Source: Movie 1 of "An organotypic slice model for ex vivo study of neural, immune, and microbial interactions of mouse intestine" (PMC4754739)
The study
The authors cut 250 µm slices of adult mouse intestine (C57BL/6 background, mostly Thy-1 YFP mice), keep them alive under a thin collagen layer in culture medium, and examine their structure, cells and muscle activity with or without the antibiotic penicillin-streptomycin.

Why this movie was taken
It shows a slice in the antibiotic-free condition (printed label "PENSTREP FREE, MORE BACTERIA"), in which some native bacteria can survive. Single grayscale panel, wide-field inverted microscope (4x or 10x). The slices contain outer muscle layers, submucosa and inner mucosa facing the lumen. From the methods it is probably ileum about 24 h after slicing, but the file does not say. No specific marker is stated, and it is unsure whether the brightness is YFP or other light. Frames are 0.5 s apart; the printed clock runs 00:00 to 00:15 (min:s). No scale bar.

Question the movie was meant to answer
Does the shape or position of the antibiotic-free slice change over the recording and, if so, where, how and how often?

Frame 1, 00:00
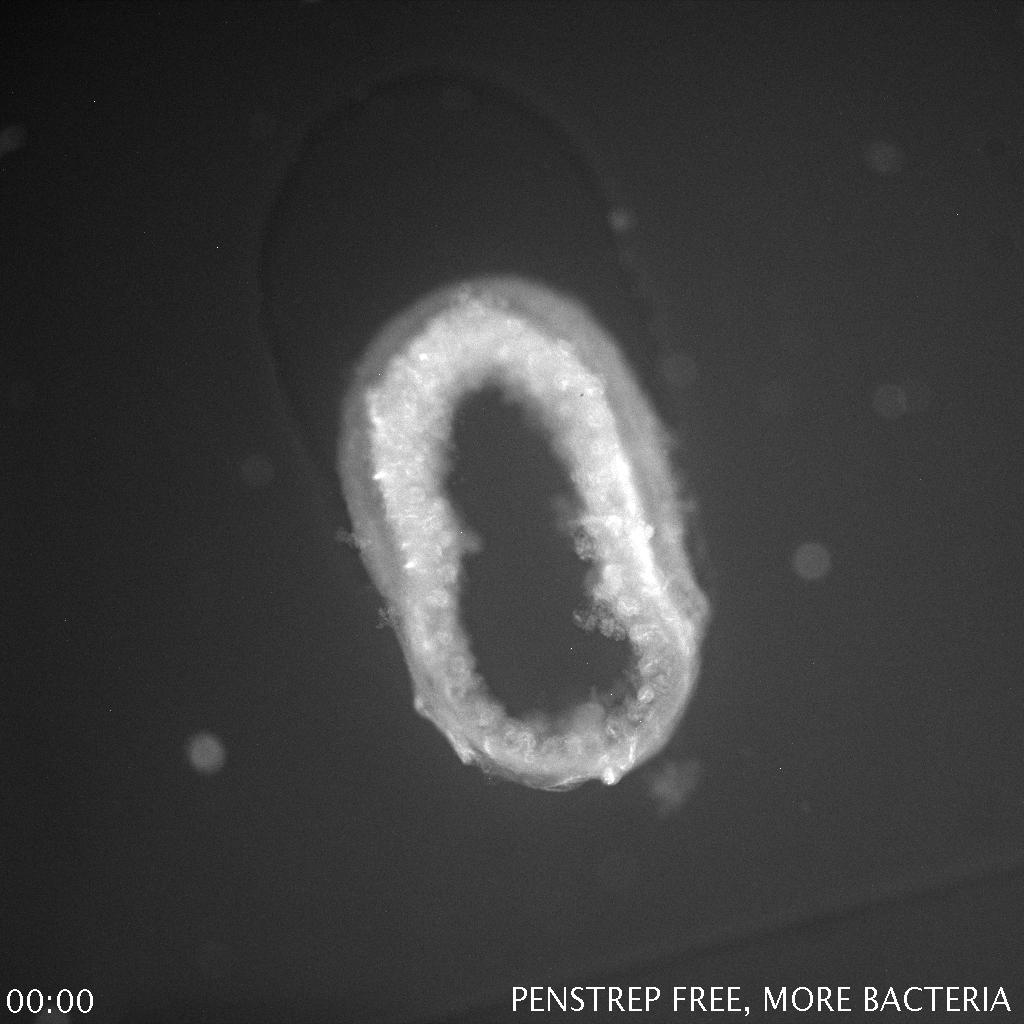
The slice is a living cross-section of mouse intestine, in which a ring of smooth muscle surrounds the submucosa and mucosa. The paler, smoother outer band is probably the muscle wall; the brighter, lumpy inner band is mucosa, with ragged villus remnants or shed epithelial clumps projecting into an open lumen. In intact intestine, interstitial cells of Cajal pace the muscle with slow waves, and enteric neurons decide how strongly each wave becomes a contraction. Circular muscle narrows the lumen. Longitudinal muscle shortens the gut along its axis, which in a thin slice would act mostly across the plane of view. Cutting removes outside nerves and blood supply but can leave these local circuits in place.

The experiment asks whether this machinery still moves the tissue when penicillin-streptomycin is omitted and native bacteria can survive; their products could act on neurons, immune cells or muscle. Bacteria themselves cannot be resolved here.

At the start the wall forms a complete, elongated ring with its layers still joined and the lumen open, so no constriction closes it. A single frame cannot tell relaxed muscle from steady tone. A faint larger oval beside the slice may be an imprint in the collagen from an earlier position, but that is a guess.

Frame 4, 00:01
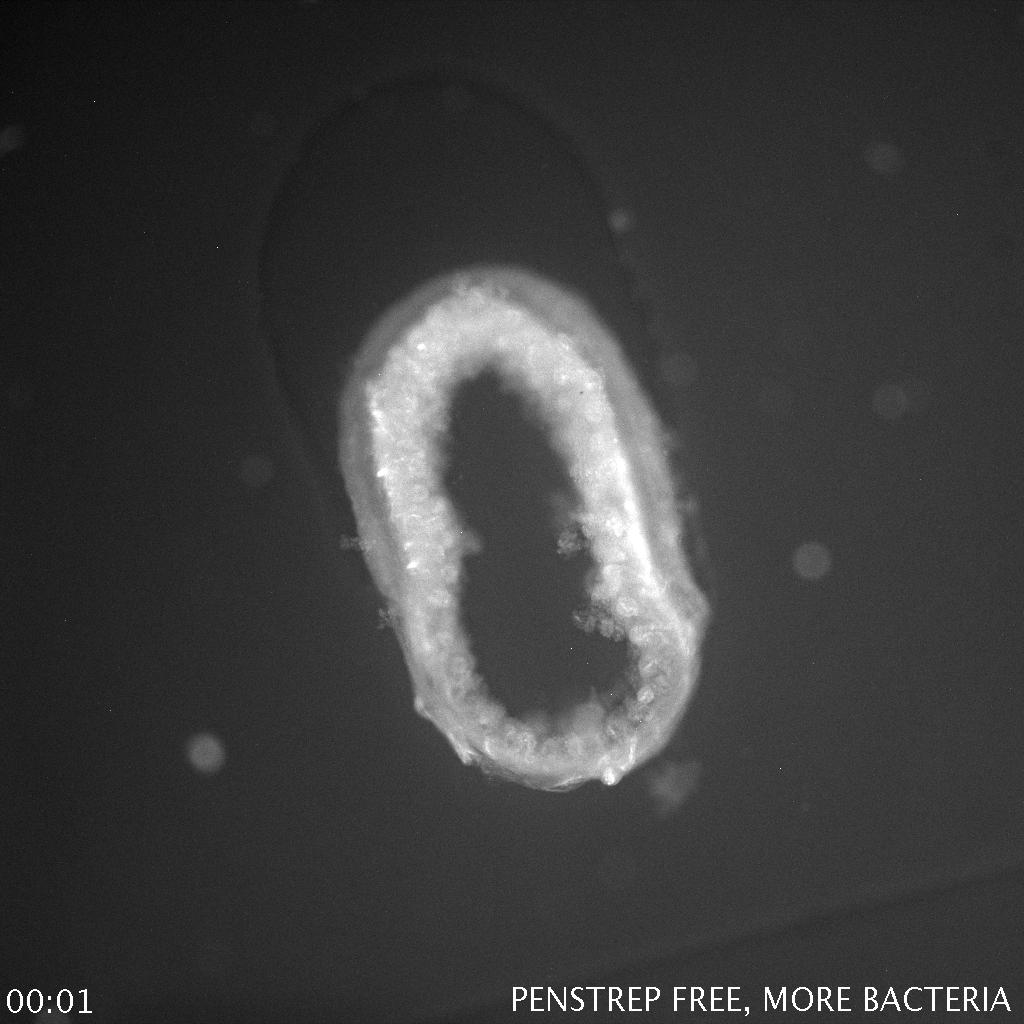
The muscle wall is moving the slice within about a second. In the first half second it pulls the free end of the ring inward by nearly 1% of the slice's length; over the next second that end bulges back out, finishing roughly 2% beyond its start, and the lumen extends with it. The opposite end and the surrounding debris stay put, so this is tissue deformation rather than stage drift.

The long side bearing the ragged villus remnants changes too: a bright mucosal bump pressed toward the muscle smooths out, while a neighbouring epithelial clump is carried about 3% further into the lumen. As the free end extends, the middle of the ring narrows by about 2% of its width, yet the whole outline lengthens by about 2%. That would fit circular muscle at the free end relaxing after a brief contraction, probably helped by the sides drawing in, and letting a small fold in the mucosa open. Longitudinal muscle tilting or thinning the slice across the plane of view could look similar.

The local motion suggests that excitable muscle survives here, but one movement cannot establish a rhythm, nerve control or any effect of bacteria.

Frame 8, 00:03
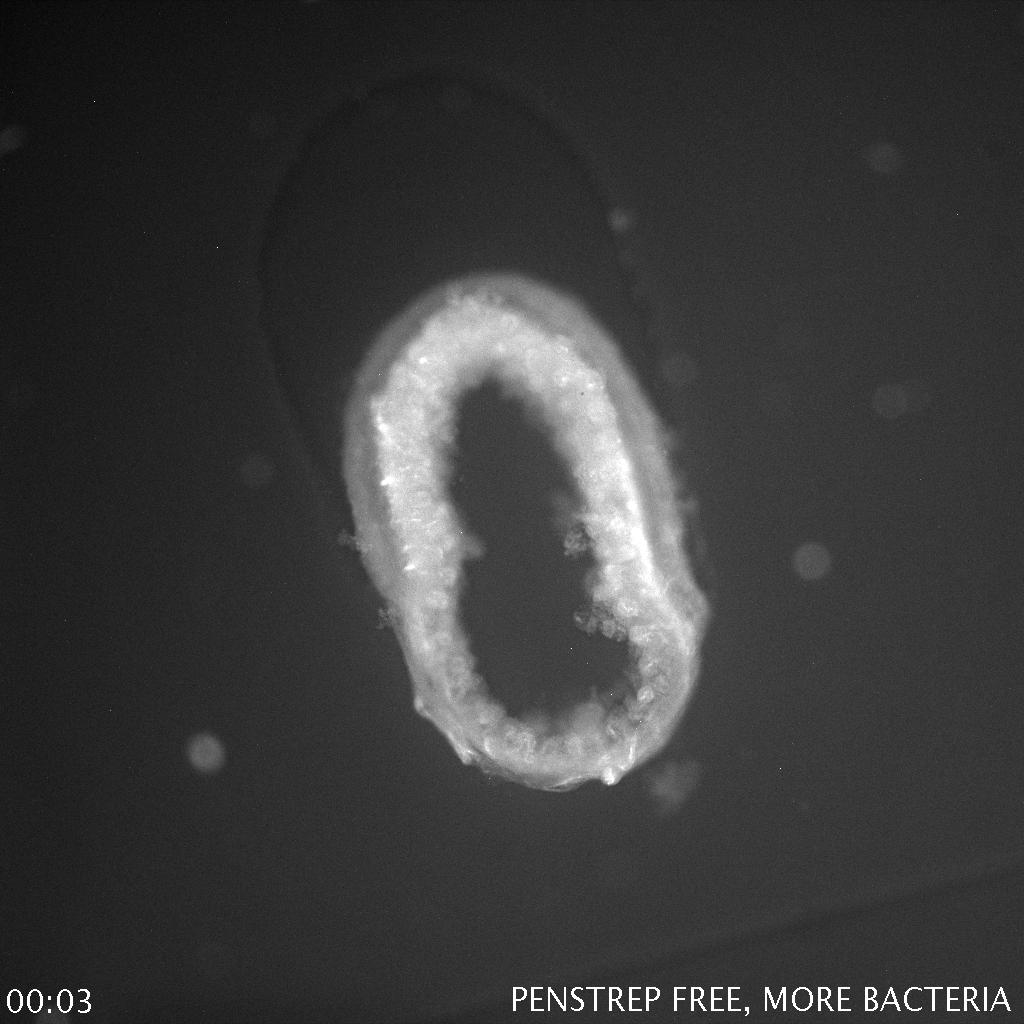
The muscle wall now partly reverses its earlier lengthening. The ring first holds its stretched shape, then its free end pulls inward over about half a second, by roughly 1.5% of the slice's length, and holds there until 3 s while the opposite end remains fixed. By the end of the interval the mucosa at the tip is already easing outward again by about 1%. As the tip retracts, mucosal spots along the smoother long side shift slightly outward, then move inward and toward the fixed end by more than 2%, so different parts of the wall move at different times, here with the tip first.

The upper epithelial clump in the lumen also draws back toward the mucosa as the tip retracts, reversing its earlier displacement. It is probably carried passively by the muscle.

This is the second inward pull, about 2.5 s after the first, which fits repeated weak contraction better than one-way settling of the slice. In isolated, perfused mouse small intestine, contractions at the slow-wave rate recur about every 1.6 seconds [PMC7817771], so pacemaker-driven activity is plausible here, but one interval does not establish a rhythm. Motion across the plane of view could also contribute, and the lumen stays open throughout.

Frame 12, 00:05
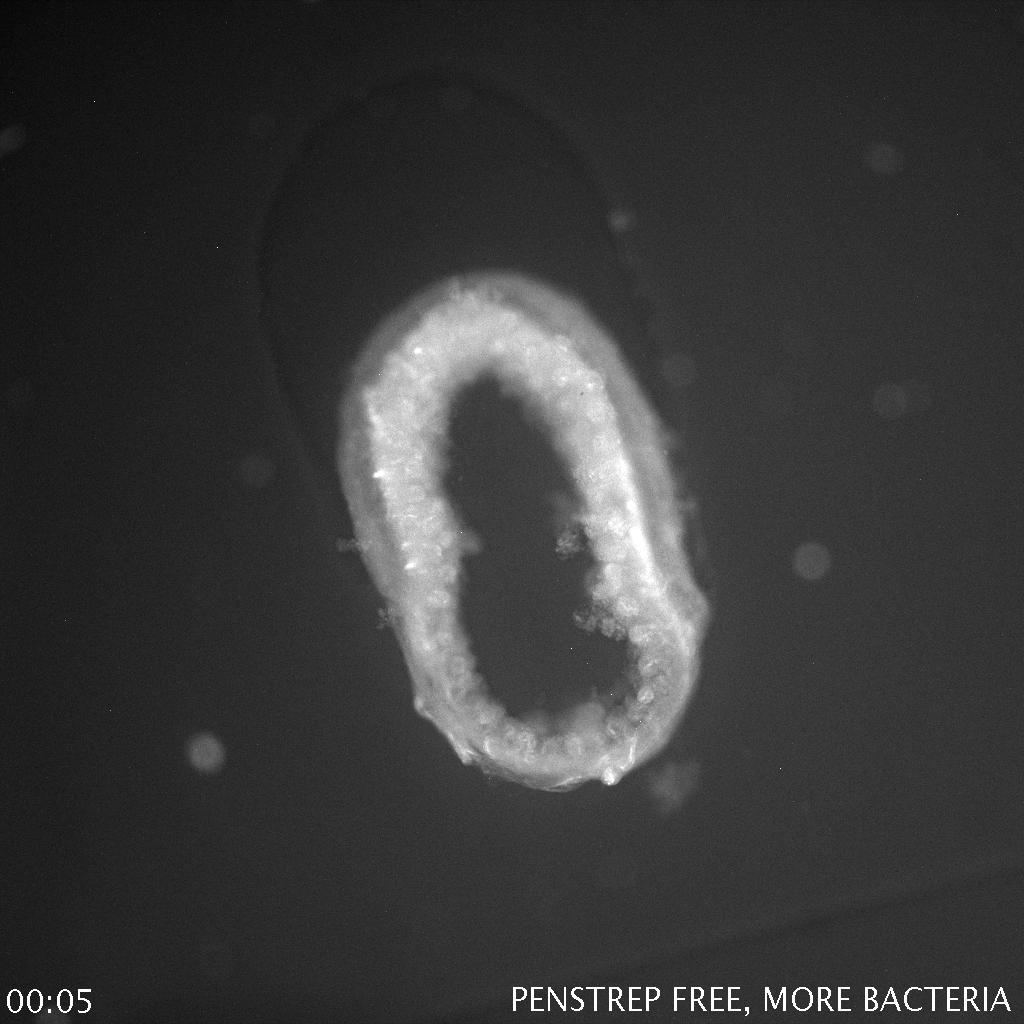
The muscle wall releases its pull on the smooth long side and makes a third brief pull on the free end. Within the first second, the mucosa along the smooth side moves outward and toward the free end by roughly 2% of the slice's length and then holds. The wall's outer edge there moves by under 1%, so the less bright outer band between them thins. The free end also retracts at about 4.5 s, by about 1% at its outer edge and 1.5% at its mucosa, and recovers by the end of the interval, while the fixed end stays put.

The upper epithelial clump on the opposite side moves with the tip: it edges into the lumen, draws back at 4.5 s and then swings further in. This pull comes only about 1.5 s after the previous one, so three pulls have now occurred at uneven gaps.

Because the mucosa travels further than the outer edge, the muscle does not simply carry its lining as one piece. A contracted band that thins as it relaxes, mucosa sliding on loose submucosa, or tilt of the slice could each produce this. The side and tip moving at different times suggests that stretches of muscle contract out of step, although passive pull around a tethered ring could also contribute. There is still no occluding contraction.

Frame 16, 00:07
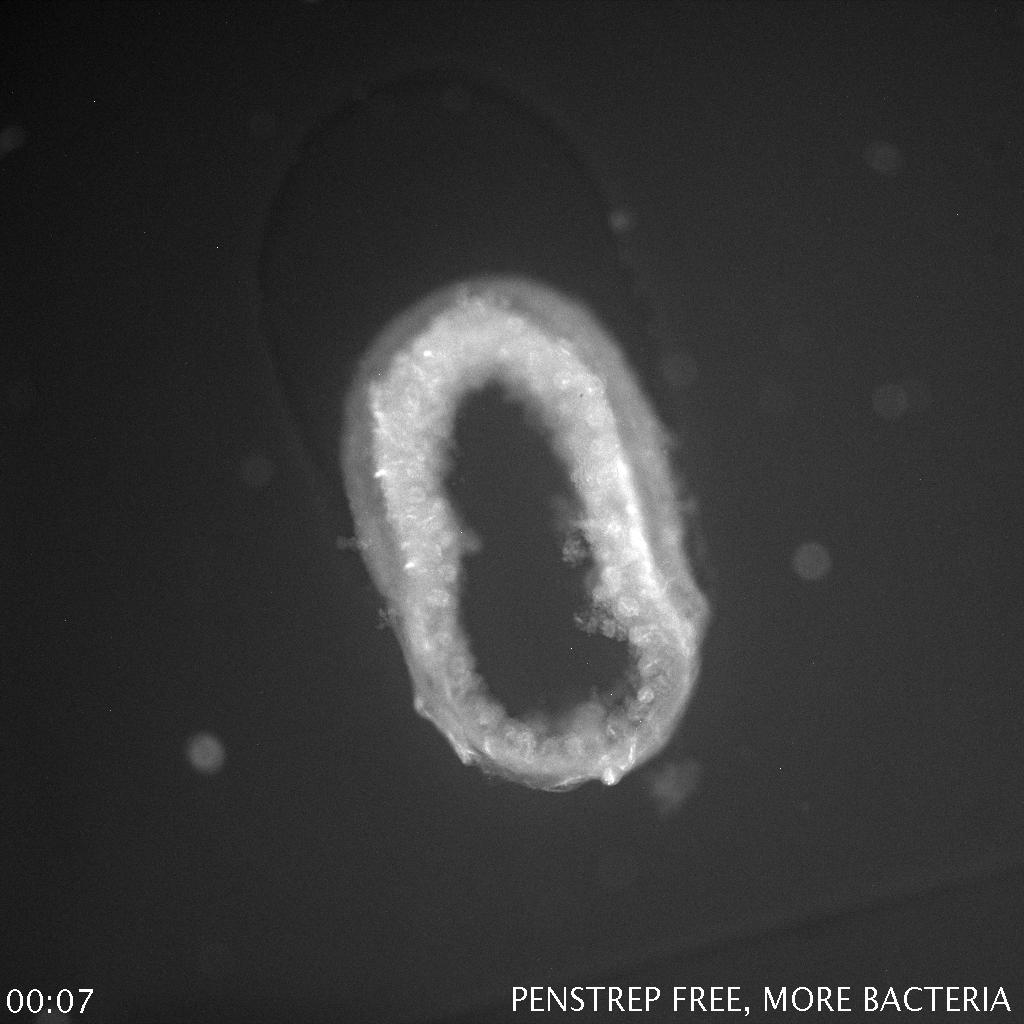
The muscle wall pulls on the smooth long side first and on the free end about a second later. In the first half second the mucosa midway along the smooth side moves inward and toward the fixed end, by nearly 2% of the slice's length, although the outer edge there moves by under 1%; the tip and the upper epithelial clump barely move. Between 6.5 and 7 s the tip snaps inward by nearly 2%, and the clump swings back toward its mucosa. As the tip retracts, the bright mucosal spots midway along the smooth side shift back toward it. By the end of the interval the tip is already moving out again, by about 1%. The fixed end stays still.

This is the fourth tip retraction, after those near 0.5, 3 and 4.5 s, and the largest so far apart from its rather brief hold. Gaps of about 1.5 to 2.5 s strengthen the case for recurring muscle contraction over settling, and lie close to the spacing of slow-wave contractions in mouse small intestine.

Here the side moves before the tip, whereas near 3 s the tip moved first, so no fixed direction of spread is apparent. Neighbouring muscle stretches may act out of step, although elastic coupling around the ring may contribute. The lumen shortens slightly but stays open.

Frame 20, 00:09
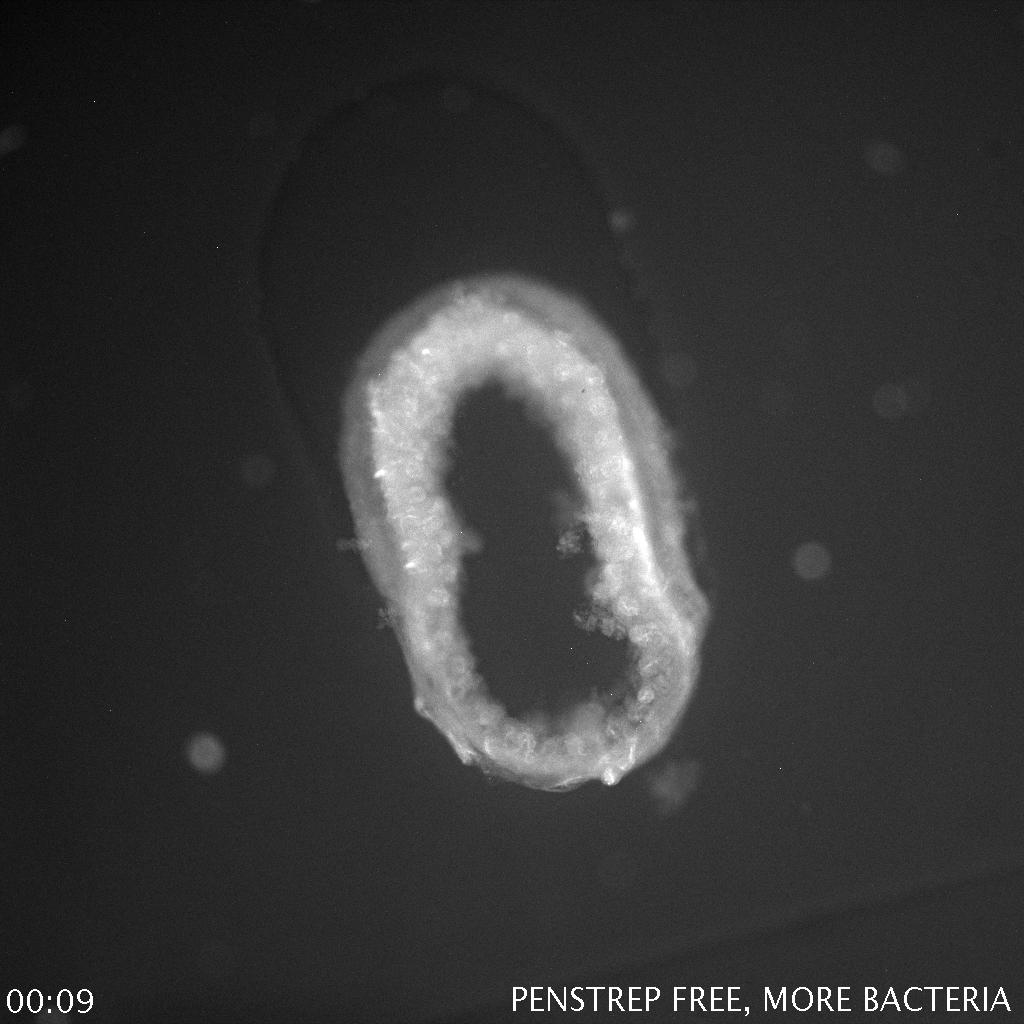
The muscle wall quickly completes the release of its latest pull, then slowly draws the free end in again. Within the first half second the free end moves out by about 1% of the slice's length, carrying its mucosa and the end of the lumen with it. It holds briefly, and from about 8.5 to 9.5 s its mucosa and the end of the lumen creep back by roughly 1.5%, while the outer edge retracts by about half as much. The upper epithelial clump swings into the lumen with the release, then eases back slightly as the mucosa creeps in. The smooth long side moves very little, and the fixed end does not move.

This fits muscle relaxing after a brief contraction, probably helped by elastic recoil, followed by a weaker, slower one. The wall therefore does not rest between abrupt twitches here; contraction strength and speed vary from one event to the next.

The slow retraction comes about 2.5 s after the sharp one near 7 s, in keeping with the earlier gaps of 1.5 to 2.5 s. A slow wave that drives only a weak contraction, or motion across the plane of view, could make it faint. The lumen remains open.

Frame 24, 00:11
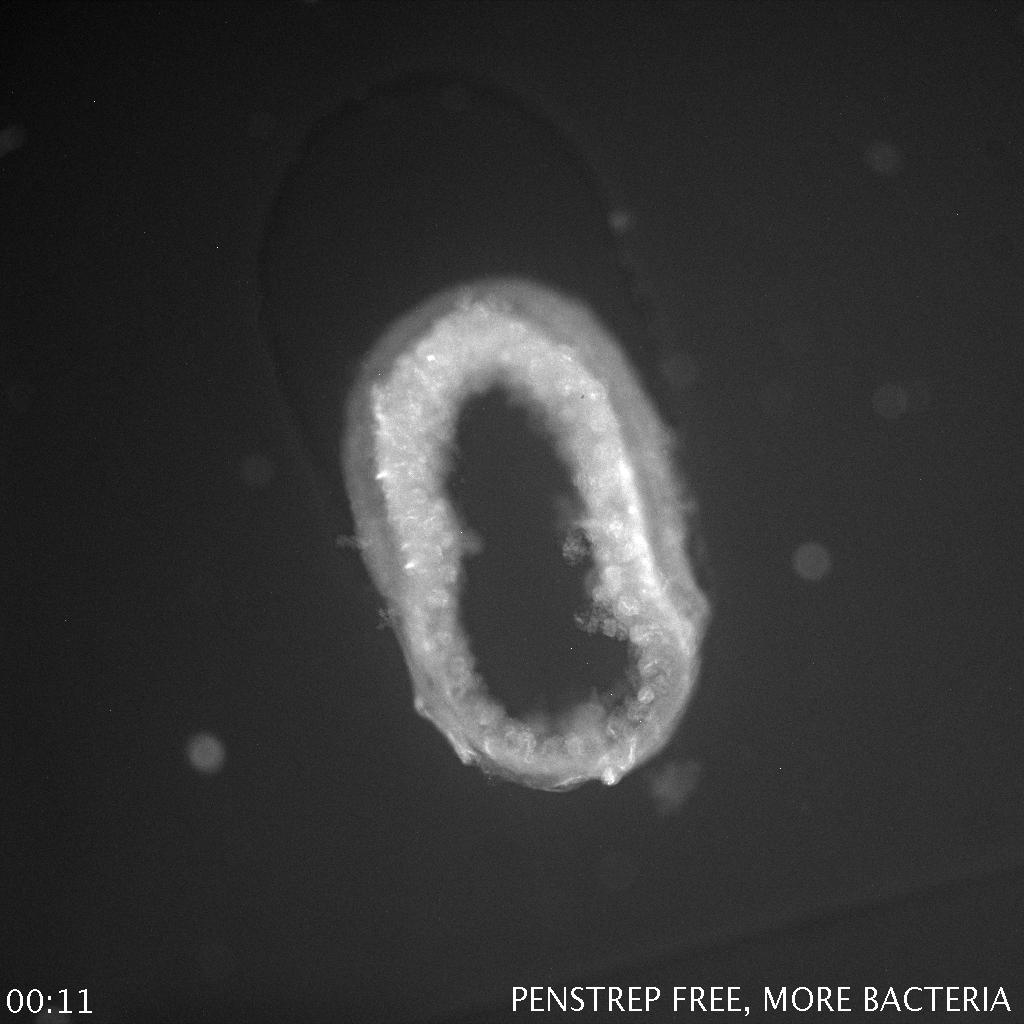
The muscle wall finishes its slow, weak pull and then makes a sharper one. The free end stays retracted until about 10 s, moves out by about 0.5% of the slice's length, and then retracts by about 1% at its outer edge and slightly more at its mucosa, mostly in the last half second. Before that, between 10 and 10.5 s, the bright mucosal spots midway along the smooth side shift inward and toward the fixed end by nearly 2%; they drift back as the tip retracts. The upper epithelial clump eases back toward its mucosa, starting before the tip moves, and the fixed end stays put.

This is the sixth tip retraction, counting the weak one just before it, after those near 0.5, 3, 4.5 and 7 s. Gaps of about 1.5 to 2.5 s make recurring activity convincing: roughly 27 per minute, somewhat below the 32–44 per minute reported for isolated, perfused mouse intestine [PMC7817771]. Slow waves at a modestly reduced rate could pace it, but no electrical signal was recorded.

The side again moves before the tip, as near 6 to 7 s but not near 3 s. That is consistent with contraction in separate muscle stretches or with elastic pull around the ring. The lumen shortens slightly but stays open.

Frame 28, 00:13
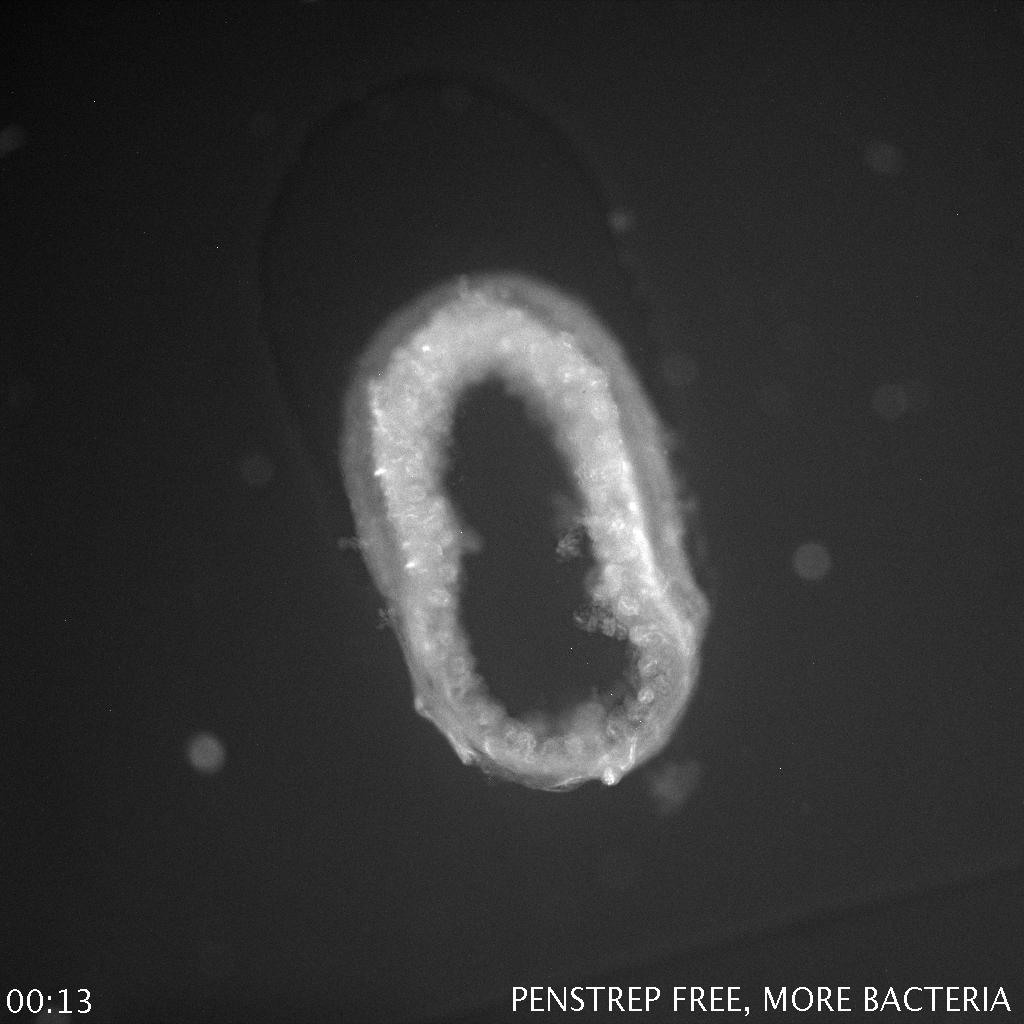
The muscle wall releases its latest pull, more slowly than near 8 s. Over about 1 to 1.5 seconds the free end moves outward by roughly 1.5% of the slice's length, the adjoining shoulder of the smooth side bows out with its bright mucosal spots, and the upper epithelial clump swings into the lumen. In the last half second the tip, shoulder and clump start back, while the fixed end stays still.

The mucosa at the free end advances by about 2.5%, nearly twice as far as the outer edge, so the outer band there looks thinner and the lumen lengthens. As along the smooth side near 4 s, the layers do not move as one piece. A band of contracted muscle thinning as it relaxes would explain this; the mucosa may also slide on the loose submucosa, move by its own muscularis mucosae, or tilt across the plane of view.

The clump is furthest into the lumen when the tip is extended and drawn back when the tip is retracted, so both probably follow the same pull on this end of the ring. The slower release and prompt partial reversal suggest that successive contractions vary, perhaps as different muscle stretches overlap.

